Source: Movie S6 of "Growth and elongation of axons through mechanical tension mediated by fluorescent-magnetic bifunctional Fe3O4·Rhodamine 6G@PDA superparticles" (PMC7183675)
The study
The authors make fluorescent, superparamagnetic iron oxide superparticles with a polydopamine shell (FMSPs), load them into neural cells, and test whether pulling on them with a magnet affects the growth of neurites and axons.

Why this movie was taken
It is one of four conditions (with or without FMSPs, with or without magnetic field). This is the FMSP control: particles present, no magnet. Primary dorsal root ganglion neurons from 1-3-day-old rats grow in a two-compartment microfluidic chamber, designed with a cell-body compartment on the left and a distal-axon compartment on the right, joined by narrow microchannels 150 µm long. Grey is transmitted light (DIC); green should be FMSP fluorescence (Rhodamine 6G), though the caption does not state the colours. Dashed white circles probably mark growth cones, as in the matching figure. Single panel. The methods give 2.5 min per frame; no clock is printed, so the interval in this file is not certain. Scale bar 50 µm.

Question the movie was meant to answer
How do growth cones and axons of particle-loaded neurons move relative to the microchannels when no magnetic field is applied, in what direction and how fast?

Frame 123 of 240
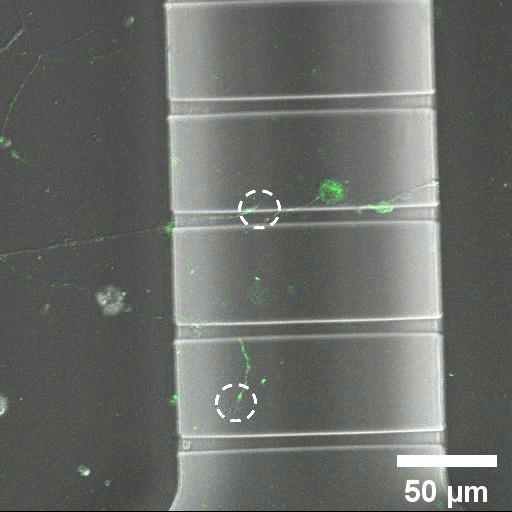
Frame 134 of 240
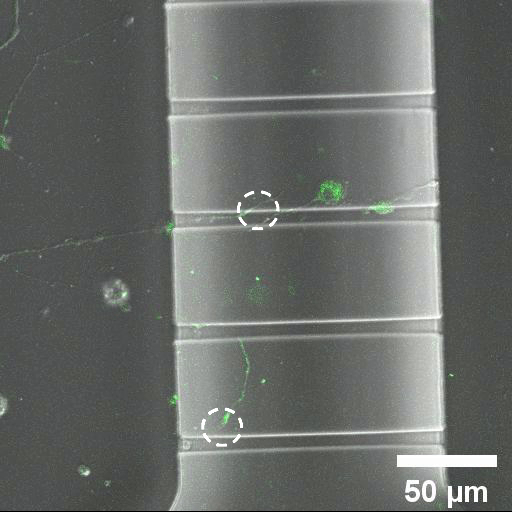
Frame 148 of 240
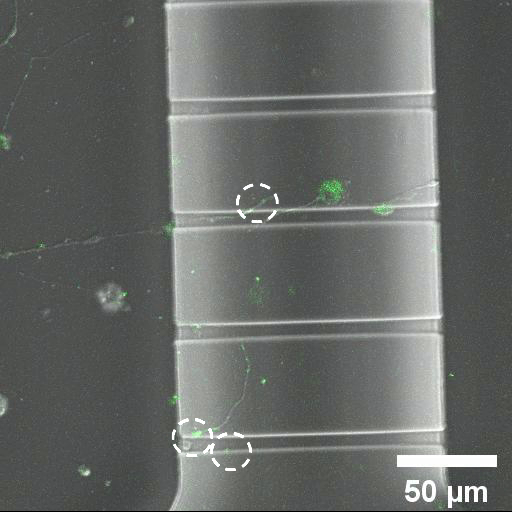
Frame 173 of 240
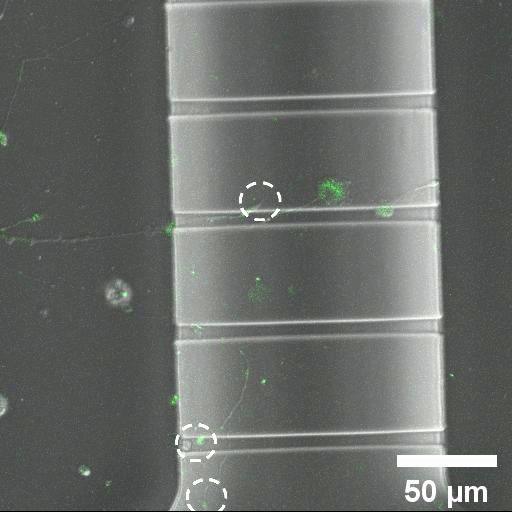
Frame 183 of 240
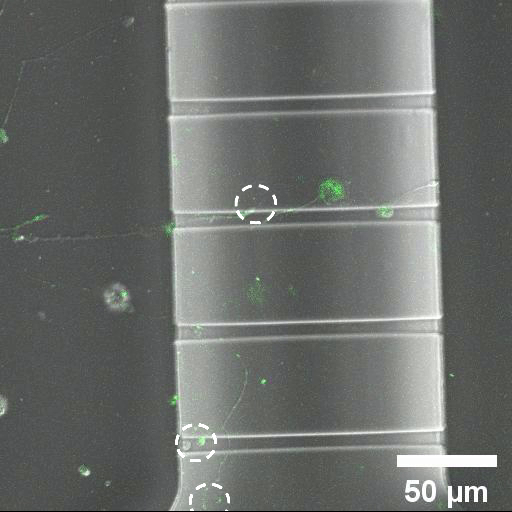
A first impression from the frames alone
The FMSP-rich branch is lost while its weakly loaded sibling keeps growing. Seen: after the turn, most FMSP signal goes into the branch heading back to the cell-body compartment. The sibling advances about 26 µm (frames 148-173) with little signal. The loaded branch's leading packet snaps back about 10 µm in three frames (165-168), and the link to the axon bend is then no longer visible. Established: sibling branches can compete for microtubules and cargo, and a detached tip recoils. Inference: a heavy particle load may lower a branch's adhesion or competitiveness even without a magnet, or cargo may simply enter the branch that fails for other reasons. This matters because the movie is meant to be the no-force baseline.

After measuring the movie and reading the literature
Particle-loaded branch tip lost while sibling grows
In one nerve fibre that split in two, the tip carrying most of the particles rounded up and lost its visible link while its weakly labelled twin grew on, but one particle-free fibre in the same study did something similar, so particles are not shown to be the cause.

What cannot be tested comes first: no label marks membrane, microtubules or adhesion, and there is one branch pair. Cause is therefore inferred.

The event itself is real, in 1 of 1 pair. A sensory axon crosses one barrier and splits near the next channel. The brightly labelled tip turns to the channel mouth; the other crosses the channel and climbs the next barrier. The second tip was already out by frame 141, so it did not start because the first failed. It covered 25.5 µm in frames 148-173, with label close to background.

The loaded tip was lost in stages. In transmitted light its link falls from 20.6 to 14.2 before the inward movement, is lost in noise of about 5 units during it, and is near zero from frame 172. A second, contaminated line score keeps some signal until about frame 182, so I date the loss only to about 164-185. Around frames 165-168 the leading packet fades into or merges with the main one, which moves about 5 µm toward the shaft; the reported 10 µm snap is partly that merger. A round body stays to the end. Drift and splices are excluded.

The suggested meaning, that load handicaps a branch, is not supported. In one of the two particle-free movies, S7, a growth cone splits and one tip ends as a small isolated body while the other branch grows on. The absence of its link is secure only from about frame 140, because contrast is poor earlier. The other particle-free movie, S8, showed no such loss at the sampling used, and a later split in S7 kept both branches. The loaded tip in the main movie had also advanced at 1.16 µm per frame while bright, similar to its sibling's later 1.0.

Evidence on the other side is kept: in Movie S3, two of six circled loaded tips lost their links, at about frames 73 and 117. They then stayed nearly in place, which speaks for attachment rather than weak adhesion. Three loaded strandings against one unloaded, with no matched counts, cannot show whether loading changes the rate.

The paper follows this axon in Fig. 7b to the mouth only, and the passages read do not mention the loss. The nearest work I opened describes opposite fates of sibling branches and contraction into a retraction bulb. What remains new is one example in a particle-loaded axon, most likely ordinary branch loss, perhaps triggered at the channel mouth. A practical note: the movie's circle stays on the ball to the last frame, though it no longer looks like a growing tip.

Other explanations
1. Particle load lowers adhesion or competitiveness. For: the loaded tip was the one lost; 2 of 6 circled loaded tips in S3 were stranded; more loaded than unloaded strandings seen (3 against 1, no matched denominator). Against: S7 without particles; earlier advance of the same loaded tip; the S3 tips stay within about 5-9 px after their links go, which suggests attachment rather than weak adhesion. About 8%.
2. Reverse order: cargo collects because the tip stalls. Against: the tip was already bright while advancing. About 8%.
3. Channel mouth or static debris at (185-192,445) as a local trap; debris was there before arrival. About 30% as a trigger within the main explanation; not separable from it.
4. Link present but unseen (focus, compression, circle overlay). For: the ridge scores in a check that persist after 173. Against: the fixed-point DIC measure is near zero from 172 and the thin sibling stays visible. About 8%.
5. General decline of the cell. Shaft green falls from 4000-7000 to about 1800-3000 late in the movie, some 40 frames after the event, while the sibling grew meanwhile. About 5%.

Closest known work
Nearest opened: PMC3911915 (opened), a model of tubulin competition that cites experiments in which growth of one branch goes with retraction of its neighbour. Same: opposite fates of siblings. Differs: gradual retraction, no stranded tip, no particles.
PMC3705140 (opened): growth cone collapse with retraction bulbs and substrate-bound fibres set by local adhesion. Same: contraction into a bulb. Differs: NG108-15 cells, no sibling comparison.
PMC7183675 (source, opened): same axon, event not mentioned.
PMC3240471 (abstract only): resource competition between branches.
PMC9856751 (abstract only): severing of Drosophila dendrites by mechanical tearing.
Left as new: only the single example in an FMSP-loaded axon. Searches for stranded tips, axosome shedding and particle load versus branch fate gave no direct match; the search covers open papers only.

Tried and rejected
Green-weighted centroid of the ball: jumps with chroma blocks, and its sum falls from 8803 to 5631 over frames 165-168 but is back at 7443 in 169, so no loss of material is claimed. DIC ridge scan: contaminated by circles and channel wall. Line-offset link score: disagrees with the fixed-point measure, contaminated by bend and circle, reported above as evidence against a firm date. Deposit at the first channel mouth: green too noisy to use. Matching Fig. 7b panels to frames by eye did not fit even spacing, so no rates per hour are given.

